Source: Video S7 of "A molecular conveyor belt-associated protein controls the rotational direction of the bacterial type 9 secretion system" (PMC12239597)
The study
The authors work with Flavobacterium johnsoniae, a rod-shaped bacterium that can glide over surfaces. They study GldJ, a protein associated with the cell-surface conveyor belt thought to drive gliding, using a strain whose GldJ lacks its last eight amino acids (GldJ ΔC8), and strains derived from it in a genetic screen.

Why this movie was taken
Genome sequencing of the screened strains found, among other changes, G223V in an acyl carrier protein synthase (label "ACP G223V") and N178K in a putative LuxR-like protein ("LuxR N178K"). Here these two mutations are in the GldJ ΔC8 background, each alone and both together. Cells are on glass in a tunnel slide, in phase contrast, with no fluorescent marker; cells look dark on grey. The on-screen label names the strain: the first frame is ACP G223V, the last is the double mutant, so the strains appear to be shown one after another. Recorded at 15 frames per second according to the methods; printed clock in seconds (0 s first, 26 s last; whether it restarts for each strain is unsure). Scale bar 5 µm.

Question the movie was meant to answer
Do these two mutations, alone or together, affect how GldJ ΔC8 cells move on glass?

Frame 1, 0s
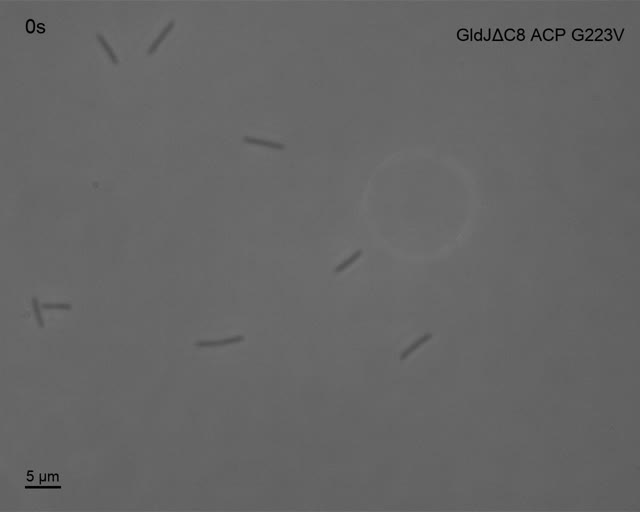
Each dark rod is one *Flavobacterium johnsoniae* cell lying on or near the glass, and the question is whether its surface machinery can still carry it along. In wild-type cells, the type 9 secretion system exports adhesins such as SprB to the surface, and a motor in the inner membrane, GldL and GldM, uses the proton motive force to drive them (PMC8986121). In the usual model, the motor moves a track associated with the lipoprotein GldJ along a closed helical loop. Adhesins riding on it grip the glass and the cell slides forward, with no flagella or pili involved. In earlier work, cells with GldJ lacking its last eight residues still secreted but scarcely moved (PMC9127263). Their motor is not dead: in the study's tethered-cell films, a GldJ ΔC8 cell spins about once per second, clockwise instead of the wild type's counterclockwise. The tail therefore probably affects how rotation is used to drive the track. How ACP G223V or LuxR N178K would reach this machinery is not obvious.

The ACP G223V strain comes first. Eight cells, roughly 4–7 µm long, lie scattered and mostly alone, in focus along their lengths, so they are probably flat against the glass. Two meet in a T, and one longer cell is slightly curved, perhaps nearing division. Their intact rod shape suggests no gross envelope damage. One frame cannot distinguish gliding from sitting still, so these positions are the baseline.

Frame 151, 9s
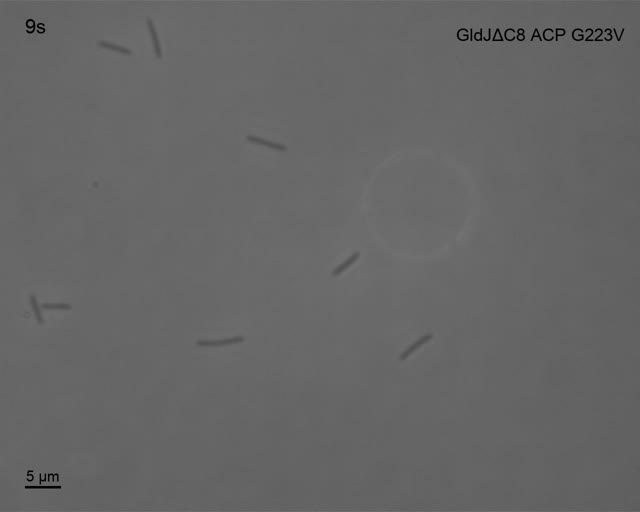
The ACP G223V cells hold onto the glass but do not glide, so this mutation alone does not visibly restore propulsion to GldJ ΔC8 here. No cell's middle moves more than about 1.7 µm from where it began over 9 s, and the largest excursions are brief, whereas wild-type cells typically glide at 1–2 µm/s and would have travelled many micrometres.

Several cells do swing in place. The neighbouring pair end up tens of degrees from their starting angles, the cell above the middle tips by about 30° near 6 s and returns by 8 s, and the shorter cell nearby rocks back and forth. The swings are irregular and reverse, which suggests rods held by one or a few contacts and pivoting by Brownian motion. Weak motor activity could also contribute, since the parent's motor can still turn a tethered cell. The curved cell and the rod farthest from the T barely turn, probably because they are held at more points. Differing angles and directions argue against flow.

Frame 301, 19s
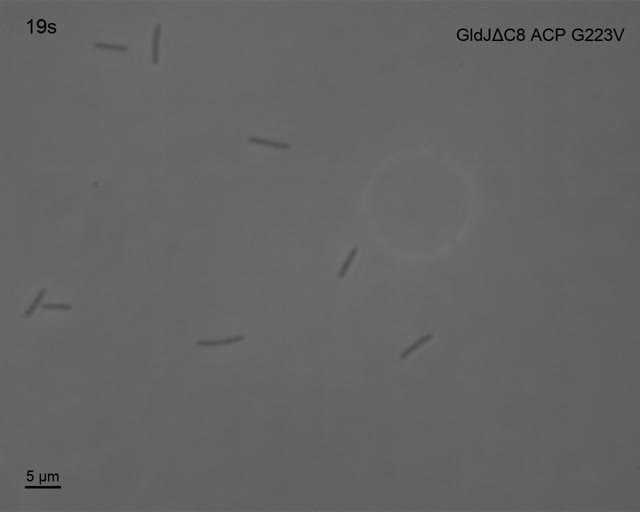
ACP G223V cells still do not glide on the glass after 19 s, which strengthens the earlier reading that this change alone does not visibly restore propulsion to GldJ ΔC8. No cell keeps a heading, and every middle stays within about 2 µm of its start.

The loosely held cells keep moving about their contacts. The upright cell of the pair slides about 2 µm along its own long axis between 17 and 19 s, then starts back, as if its body slips to and fro over an attachment. Thermal motion should move a free rod this size by about 1 µm in that time, so no motor is required. The short cell swings from oblique to nearly upright by 11 s, back to a shallow angle by 14 s, and is steep again by 18 s, swings that reverse and look mostly thermal.

One cell of the T stands out. It leans one way until 18 s, then turns smoothly clockwise through the upright by more than 50° in under a second, while its partner barely moves, which argues against flow. That is faster than such a rod usually diffuses, and clockwise is the direction in which tethered GldJ ΔC8 cells spin, so motor activity is possible here. The curved cell stays pinned and shows no division.

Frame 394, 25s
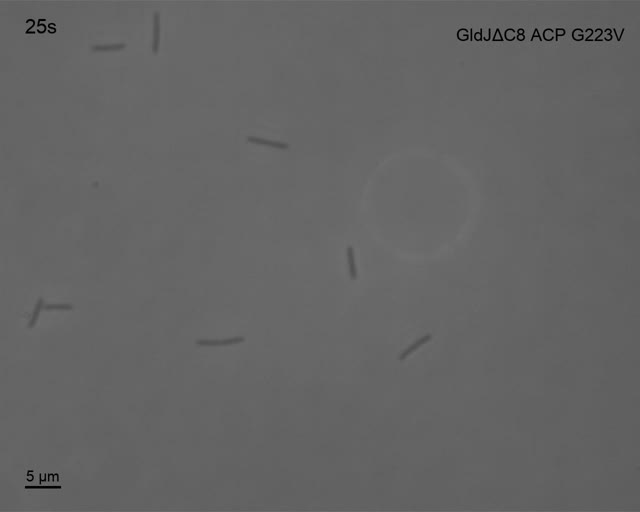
One ACP G223V cell now turns almost like a tethered motor, yet none of the strain glides in a sustained way by 25 s. The mobile cell of the T carries on the clockwise turn it began before 19 s, sweeping across its partner near 20 s and on round to the far side by 22 s, probably almost 300° in about 3 s, though one step is too fast to follow fully. From 20 s it hinges on one pole, beside its partner's end, then swings back about 60° and hangs obliquely. Thermal motion should turn a rod this long by only tens of degrees in 3 s, so a motor pulling through a single contact probably drove it. The direction matches tethered GldJ ΔC8 cells.

The upright cell slides about 2 µm along its long axis between 22 and 24 s, at about 1.4 µm/s, without turning end for end, and stays there. This could be a very short glide, or the body slipping thermally over its contact, as in its earlier shuttling. The short cell turns about 75° counterclockwise in one second near 23 s, more than thermal pivoting usually gives.

The other cells, including the curved one and the T partner, hold their places, which argues against flow. The motor probably can act, then, but does not turn its action into lasting forward movement.

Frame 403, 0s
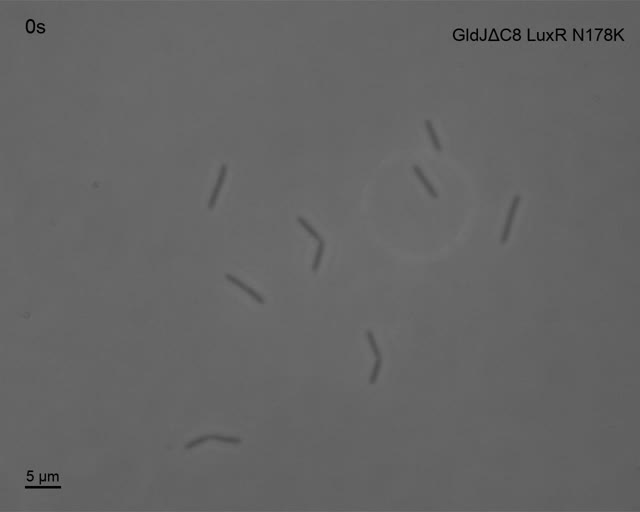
The ACP G223V cells finish their 26 s without sustained gliding. In the last second all eight hold position, and a few, including the short cell, tilt by only about 10°. On this evidence, ACP G223V alone does not visibly restore effective propulsion to GldJ ΔC8 cells.

The film now starts on a different strain, LuxR N178K, with the clock back at zero, so the new positions are not movement. Five cells are single rods about 4–7 µm long. Three others form chevrons whose arms, roughly 3.5–4.7 µm each, meet end to end near the midpoint. These are probably sister cells late in division, still joined at the septum and bending there, though separate cells touching at their poles could look similar. More chevrons than in the first strain could reflect growth stage or chance, so they do not show that LuxR N178K alters division. Whether these cells glide must be judged from this new baseline.

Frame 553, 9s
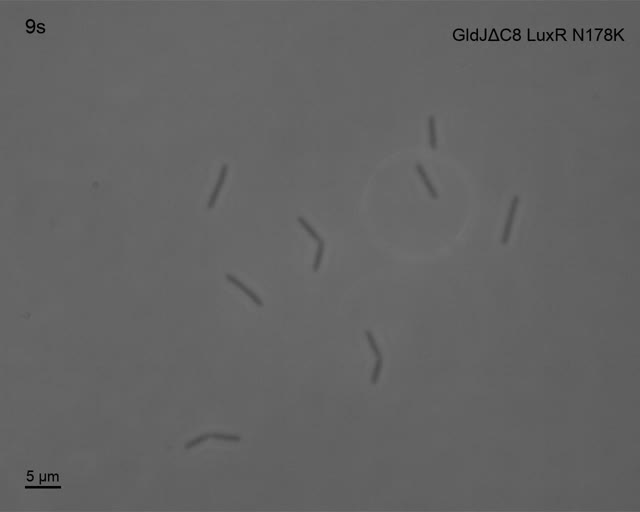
The LuxR N178K cells also hold onto the glass without gliding, so over these 9 s this mutation alone does not visibly restore propulsion to GldJ ΔC8. All eight cells or pairs stay within about 0.5 µm of where they started, except for one brief hop by the shortest rod.

They also pivot less than the ACP G223V cells did. The single rod beside the central chevron wavers by only about 5° back and forth. The shortest rod jitters around one angle until 8 s, then snaps upright by about 30° within 0.2 s and hops about 1 µm along its long axis. By 9 s it has dropped back and stands nearly upright. A contact probably let go and the cell was caught again at a new angle; a short pull by the motor is possible but not needed, as nothing continues from it. Most cells are therefore probably held at several points, but with so few cells this does not show that LuxR N178K strengthens adhesion.

The chevrons keep their bends, as expected if both arms are stuck down; this does not tell joined sisters from touching cells.

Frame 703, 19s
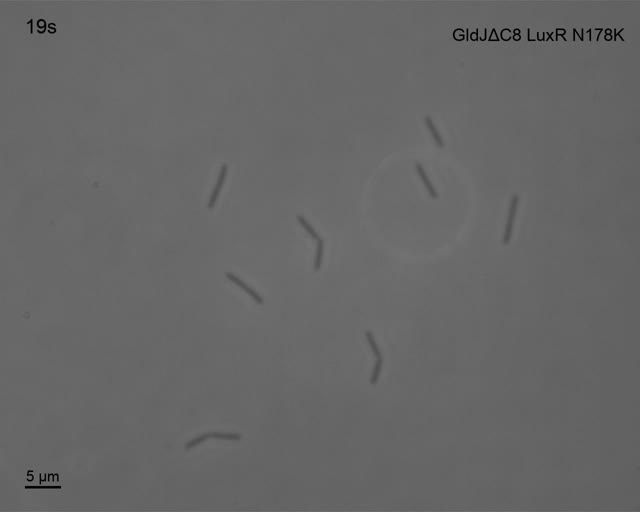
The LuxR N178K cells are still anchored and not gliding at 19 s. All eight cells or pairs stay close to their places, within about 0.5 µm apart from one short-lived jump by the shortest rod, which strengthens the reading that this mutation alone does not visibly restore propulsion to GldJ ΔC8.

The shortest rod is the one clear mover. It stays almost upright until 16 s, leans by roughly 25° near 17 s, stands up again by 18 s, and leans once more by 19 s. Each time its two ends shift in opposite directions while its middle hardly moves, so it turns about a small, roughly central contact and does not slide. It flips between the same two angles, which suggests a rod wobbling thermally between two weak holds, though weak motor activity cannot be excluded. Its nearest neighbour holds still, which argues against flow.

The rod beside the central chevron wavers by only a few degrees. The chevrons keep their bends within a few degrees, so they do not show whether they are joined sisters or touching cells.

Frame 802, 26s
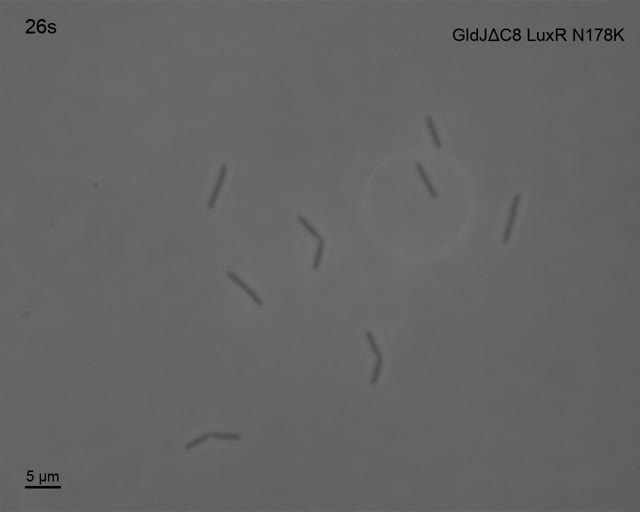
The LuxR N178K cells remain anchored to the last clock reading, with no gliding over 26 s. All eight cells or pairs keep their places to within about 0.5 µm, so this mutation alone, like ACP G223V alone, does not visibly restore propulsion to GldJ ΔC8 on glass.

The shortest rod now reverses its lean. It stands more upright at 20 s, tips back by 22 s, then rights itself partway and stays near that angle from 23 s. Swings of only 10–15° in both directions, about a middle that hardly moves, favour Brownian wobble on a small contact over a motor turning the cell steadily one way, though weak or intermittent motor activity is not excluded. The rod beside the central chevron also rocks by several degrees around an unchanged position.

The chevrons keep their bends without separating, so whether they are joined sisters remains open. The double mutant is still to be tested.

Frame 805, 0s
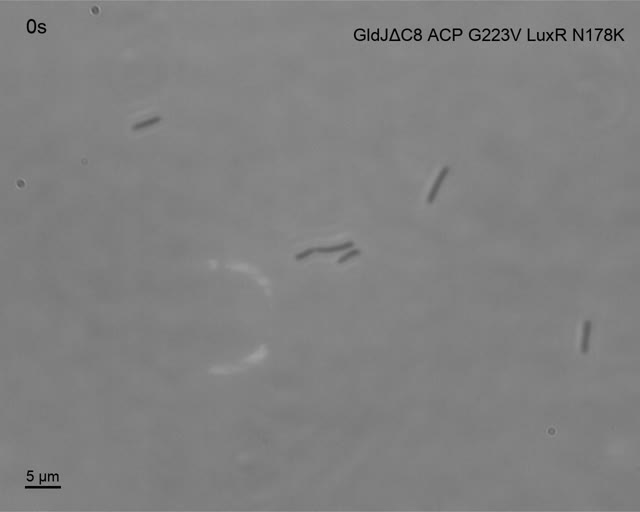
The film now moves to the double mutant, GldJ ΔC8 with ACP G223V and LuxR N178K together, and the clock restarts, so the new positions are a baseline and not movement. Neither change alone visibly restored propulsion; this strain tests whether both are needed together. If they are, cells should slide along their long axes by several micrometres within seconds. If not, they should stay put or only pivot, as before.

Three cells are single rods about 4–6 µm long. In the central group, a wavy body about 8 µm long, with a bend nearer one end, lies beside a short rod of about 3.3 µm. The wavy body is probably two or more cells end to end, either unseparated sisters or touching neighbours, while the short rod may be a recently divided cell. With so few cells, these shapes do not show a division effect. All are in focus, so they probably lie flat near the glass, but one frame cannot show whether they are attached or gliding.

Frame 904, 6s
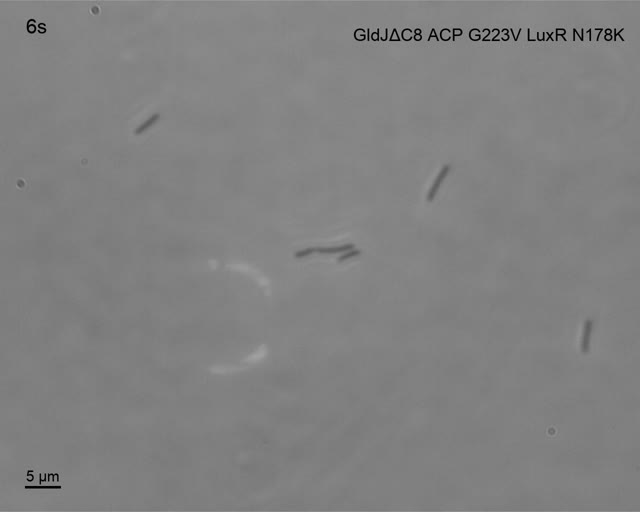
The double mutant cells stay anchored and do not glide in the first 6 s, so there is no sign yet that the two mutations together restore propulsion to GldJ ΔC8. Every cell's middle stays within about 1 µm of its start, where a wild-type cell would typically have covered several micrometres.

Two single rods pivot instead. The shortest single rod turns about 35° within little more than a second, then wavers back and forth by 15–20° about a fixed middle, so it is probably held by a small central contact. The rod nearest the group swings about 30° to just past upright by 2 s, its middle shifting about 1 µm, then returns in steps to near its first angle by 6 s. Its contact is therefore probably a little off-centre. Reversals and different timing favour Brownian pivoting over flow or a steadily turning motor, although weak, reversing motor activity could look similar.

The third rod and the central group shift only slightly, probably because they have more contacts. The wavy body and short rod stay side by side.

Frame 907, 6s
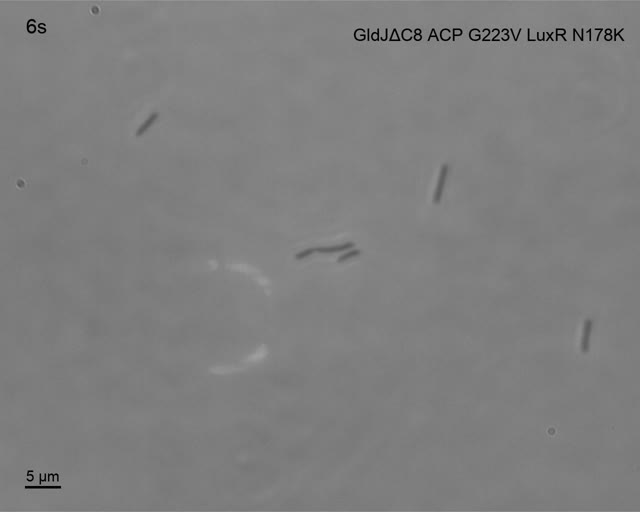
The double mutant cells are still pivoting in place and not gliding, although only about 0.2 s has passed, so this adds little to the test of whether the two mutations together restore propulsion. The rod nearest the group tips back toward upright by roughly 15°, counterclockwise, while its middle moves by about 0.4 µm. Its return to the starting angle was therefore not a settling.

The shortest single rod also steepens, by about 10°, around its own middle. Thermal motion should turn rods of these lengths by roughly 7–10° in this time, so the short rod's tilt is ordinary and the other's is about twice the typical step. One step of that size does not require a motor, but does not exclude one. Both turn the same way this time, but the third rod does not move, so flow is unlikely. The wavy body and short rod stay side by side, probably held by more contacts.

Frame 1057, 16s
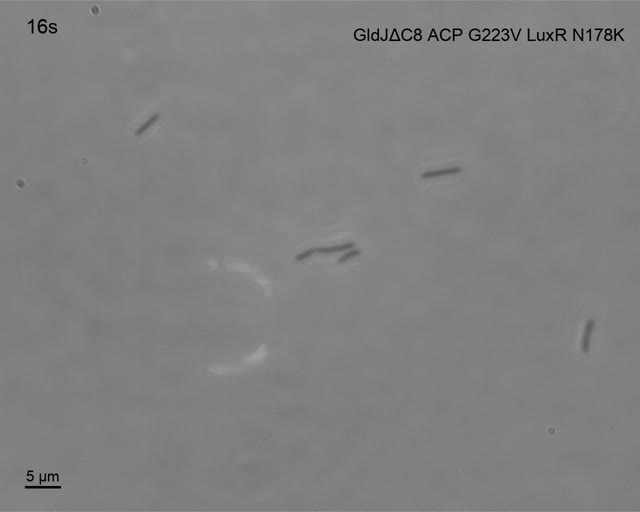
One double mutant cell makes a fast, nearly full turn just after 6 s, the clearest sign of motor activity so far, but none shows sustained gliding by 16 s. The rod nearest the group hinges near one pole while its other end sweeps counterclockwise, about 240° in 1.4 s. It slows, reaching about 300° by 9 s, as the body slides back over the contact until it is held near its middle again, about 2 µm from where it began. Then it only rocks by 10–20°.

Thermal motion should turn a rod held at its pole by about 10° in that time, and its neighbours hold still, which argues against flow. A motor pulling through one contact that shifts along the body would explain both the turn and the slide. Tethered wild-type cells also spin counterclockwise and GldJ ΔC8 clockwise, but one turn cannot show a change of direction.

The shortest single rod behaves differently. It swings about 70° clockwise from steep at 8 s to flat by 10 s, is steep again by 13 s, and then partly reverses, all about a nearly fixed middle. This exceeds the roughly 30° expected of a free rod in that time, but it reverses, so thermal wobble and weak motor activity both remain possible. The third rod and central group stay put.

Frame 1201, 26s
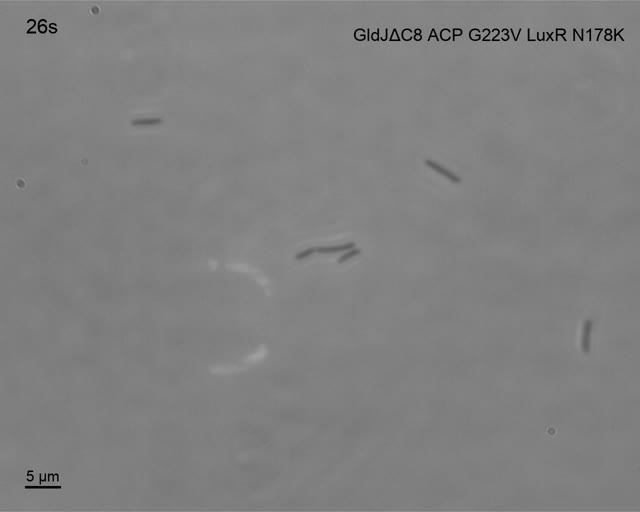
The double mutant cells end their 26 s without sustained gliding, so ACP G223V and LuxR N178K together do not visibly restore effective propulsion to GldJ ΔC8 on glass. In the study's other films, three GldK point mutants in the same GldJ ΔC8 background do travel, several of their cells by 4–10 µm in the same time, so the missing piece for regained movement is probably in GldK.

Two rods keep pivoting on small contacts. The rod nearest the group stays almost flat until 19 s, tilts to about 50° by 22 s, then swings back through flat by more than 80° before 26 s, its middle wandering only about 0.6 µm. It does not repeat its earlier full turn. The shortest single rod also reverses repeatedly, including a turn of about 60° between 21 and 23 s. These reversals favour thermal wobble, but the largest swings exceed typical diffusion, so weak, intermittent motor activity remains possible; removing the proton motive force would test that. The third rod and the group stay fixed, again arguing against flow.

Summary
In *F. johnsoniae*, a proton-driven motor (GldL and GldM) is thought to move surface adhesins such as SprB along a helical track associated with GldJ, and adhesins gripping the glass push the cell forward. Cells lacking GldJ's last eight residues still secrete but scarcely move (PMC9127263). In the study's tethered-cell films, one such cell still spins, clockwise instead of counterclockwise, so its motor works.

All three strains held onto the glass for about 26 s, and none showed sustained gliding. Of eight ACP G223V cells, four pivoted widely. One of the T pair turned clockwise by probably almost 300° between 19 and 22 s, and another cell slid about 2 µm along its long axis between 22 and 24 s, then stopped. LuxR N178K cells were steadier: only the shortest rod clearly moved, with a 30° snap and a 1 µm hop between 8 and 9 s and later leans of about 25°. In the double mutant, two of three single rods pivoted. One hinged near a pole and swept about 240° counterclockwise in 1.4 s just after 6 s. Cells next to the movers stayed fixed, so flow is unlikely. Adhesion, and probably some motor activity, persist without effective propulsion.

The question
The movie answers this partly. Neither mutation, alone or together, visibly restores gliding: cells stay near their starting places in ACP G223V (0 and 25 s), LuxR N178K (0, 19 and 26 s) and the double mutant (0, 6 and 26 s). Wild-type cells, typically gliding at 1–2 µm/s, would have covered tens of micrometres. The study's film of GldK point mutants in the same background shows what recovery looks like: several cells travel 4–10 µm in the same time.

Whether the mutations alter subtler behaviour, such as pivoting, turning direction or attachment, cannot be judged. The GldJ ΔC8 parent and wild type are not shown gliding alongside, each strain has one field with few cells, and rare or slow gliding could be missed.

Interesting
1. The 240° and nearly 300° turns far exceed what thermal motion should give rods held by one pole (tens of degrees at most), so a motor probably drove them through a single contact (moderate confidence). Most smaller swings reverse and could be thermal. Repeating the recording with and without CCCP to collapse the proton motive force would test this.

2. The ACP G223V cell turned clockwise, like tethered GldJ ΔC8 cells, and the double mutant cell counterclockwise, like wild type. With one clear turn each, and the first made against a neighbour, this may be chance (low confidence). Many tethered cells of each strain, scored for direction, would tell.

3. Fewer LuxR N178K cells pivoted than ACP G223V cells. This could mean more contacts with the glass, perhaps through altered adhesin display, but chance or growth stage could explain it (low confidence). Attachment assays and SprB immunolabelling, with the parent strain alongside, would help.

4. Three LuxR N178K pairs formed chevrons, and one double mutant body was wavy. Sister cells may separate slowly, perhaps because non-gliding cells cannot pull apart (speculative). Membrane staining would tell joined sisters from touching cells, and growth time-lapses of all strains would measure separation time.

